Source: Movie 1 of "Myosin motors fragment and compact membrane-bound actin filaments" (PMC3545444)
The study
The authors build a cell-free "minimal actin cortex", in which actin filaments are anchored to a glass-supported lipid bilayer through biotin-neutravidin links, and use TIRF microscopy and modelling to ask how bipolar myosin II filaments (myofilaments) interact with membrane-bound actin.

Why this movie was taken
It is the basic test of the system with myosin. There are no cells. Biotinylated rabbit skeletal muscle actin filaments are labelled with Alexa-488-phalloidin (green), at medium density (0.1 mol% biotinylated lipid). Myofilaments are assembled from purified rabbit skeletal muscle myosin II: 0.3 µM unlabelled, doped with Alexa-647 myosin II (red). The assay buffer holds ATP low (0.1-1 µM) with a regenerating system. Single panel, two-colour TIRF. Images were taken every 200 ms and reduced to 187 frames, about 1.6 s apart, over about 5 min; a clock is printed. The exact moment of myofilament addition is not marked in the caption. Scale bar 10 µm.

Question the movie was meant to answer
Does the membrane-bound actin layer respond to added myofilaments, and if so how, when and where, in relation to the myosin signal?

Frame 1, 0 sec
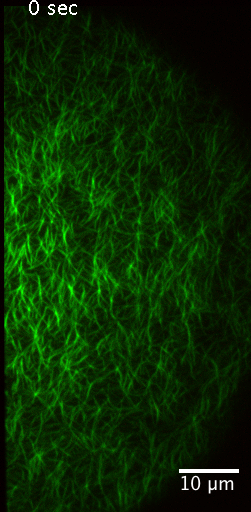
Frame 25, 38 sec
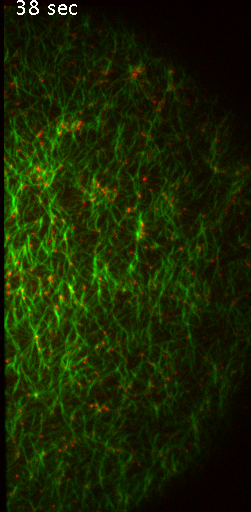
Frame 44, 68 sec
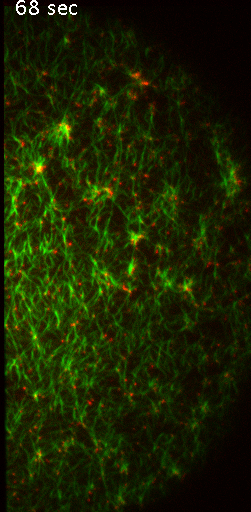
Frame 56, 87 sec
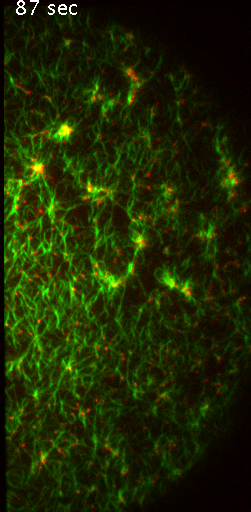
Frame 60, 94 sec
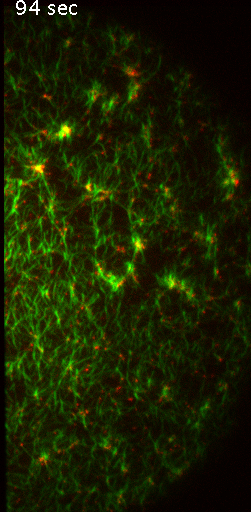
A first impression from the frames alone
Aster sites may be prepatterned by dense actin knots present before myosin arrives. In the frames, several locally dense or radiating patches at 0 s lie near where asters later stand: above the central aster, at the central aster, right of centre, at the upper left and in the lowest mesh. Inference: overlaps or neutravidin-crosslinked knots may serve as nucleation sites, so initial connectivity rather than chance motor landing would set the pattern. The match was made by eye and not tested statistically.

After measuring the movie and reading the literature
Asters inherit, weakly, the starting actin pattern
In one field of an artificial actin layer, 10 of the 18 strongest clumps later pulled together by myosin stood in the fifth of the area that was richest in actin beforehand, but simple retention of the starting pattern explains most of this and star-shaped knots do not predict clumps.

Two tests this idea needs could not be run: a second medium-density field and a monovalent linker. What follows is one field and 18 asters.

Myosin appears at about 26 s, so the earlier frames map where actin lay before any motor. The first reader saw dense or radiating patches near later asters and proposed that knots seed them.

The density bias is there. Ten of 18 asters stand in the richest fifth of the area and none in the poorest; 16 of 18 are denser than the median of their own surroundings. Mean excess is about 13%, beyond local random positions and rigid shifts of the whole pattern even after allowing for the choice of scale (p=0.008). Picking asters by myosin, or in a later time window, agrees. It is not robust to everything: without the two densest asters p is 0.052, the three left-hand asters show none of it, and the eleven strongest alone are not significant at fine scale.

The knot idea fails as a rule. Two cases are striking, but only two or three of the 30 sharpest initial peaks lie within 1.5 µm of an aster. Star-like filament convergence does not separate aster sites from their surroundings (AUC 0.49), though the same score finds implanted stars and real asters. Six of 30 peaks match when 32 late peaks are used (p=0.02), so fine structure is not wholly uninformative.

Why, then, the bias? My first draft said contraction amplifies density differences. Two later tests went mostly against that. The late pattern tracks the early one with a slope near 1 (0.89-1.09): differences are kept, with much new variation added. Surrogates that keep the early pattern but relocate the remaining change reproduce the enrichment at 0.5 µm and most of it at 0.8 µm; surrogates without retention do not. At 1.3 µm the real asters remain somewhat above the surrogates (p from 0.07 to below 0.004, by retention scale, uncorrected), and large asters came from richer areas than small peaks. Some extra gathering is possible, not shown.

The first visible myosin landings show no detected addition to actin; by frames 27-30 myosin does add, after contraction has started. Because only some myosin is labelled, chance landing may contribute.

The source paper's Figure 1D shows such a field before and after, and Figure 2 the low-density case; nothing I read or saw there relates foci to starting density. Aggregates sharpening from initial excesses are known in cell-ghost rings. What is left as new is a count for a flat membrane-bound layer, most of it explained by ordinary inheritance of the starting pattern.

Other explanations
1. Rich areas are amplified beyond simple retention (about 15%). For: the s8 excess above; backtracked sources are richer than end points (1.22 against 1.13 at s5) and than backtracked small peaks (1.22 against 1.10), though the tracker may lock on to bright structures. Against: slopes near 1; s3 and s5 fit retention. My first draft favoured this; the slope test did not support it.
2. Discrete knots or neutravidin-linked nodes nucleate asters (about 5%). For: two striking cases. Against: poor peak-to-aster match and no star signal. Crosslinks cannot be seen here and the monovalent-linker test cannot be run.
3. Chance motor landing alone (about 5%). Myosin at frames 18-20 and 23-25 shows no detected addition to actin (AUC 0.62 and 0.67; intervals span 0; actin 0.76). At frames 27-30 it adds (coefficient 0.52, interval 0.17-1.17; combined AUC 0.80), after contraction has begun. A contribution is not excluded: only some myosin is labelled.
4. Illumination, label patchiness or chance in a single field (about 5%). Local normalisation, shift nulls and myosin-based picking argue against it; patchy phalloidin is not excluded.

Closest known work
Nearest: PMC9618044 (opened; passages). Same: in cell-ghost contractile rings, regions initially above the mean sharpen into aggregates and deficits empty. Differs: one-dimensional rings and myosin rather than pre-motor actin. Left as new here: a per-site count in a flat membrane-bound actin layer imaged before motors arrive, and the finding that retention nearly suffices.
PMC6171965 (opened): simulated asters align with fixed filaments; imposed anchors, not natural density.
PMC9999349 (opened): membrane-bound actin quantified before myosin, with connectivity promoting asters; compares membrane compositions, no within-field site map in the passages read.
PMC5007339 (opened): contraction depends on myosin density and connectivity; no site prediction in the passages read.
PMC5429089 (opened): same minimal cortex on phase-separated membranes, foci near domain boundaries; no test against initial density found.

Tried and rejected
Amplification as the main explanation: log slopes near 1 (0.89 at s5, 1.09 at s8, frame 139), so I withdrew it. Late voids as support: the 20 deepest were at 0.784 before myosin against 0.970 +/- 0.042, but 7 of 20 lie within 10 px of the edge and interior ones are only 0.885. A gradient-based star score failed its own control (NaN) and was replaced by a ridge score that passed. Drift rejected. Two tests cannot be run: a second medium-density field and a monovalent linker.

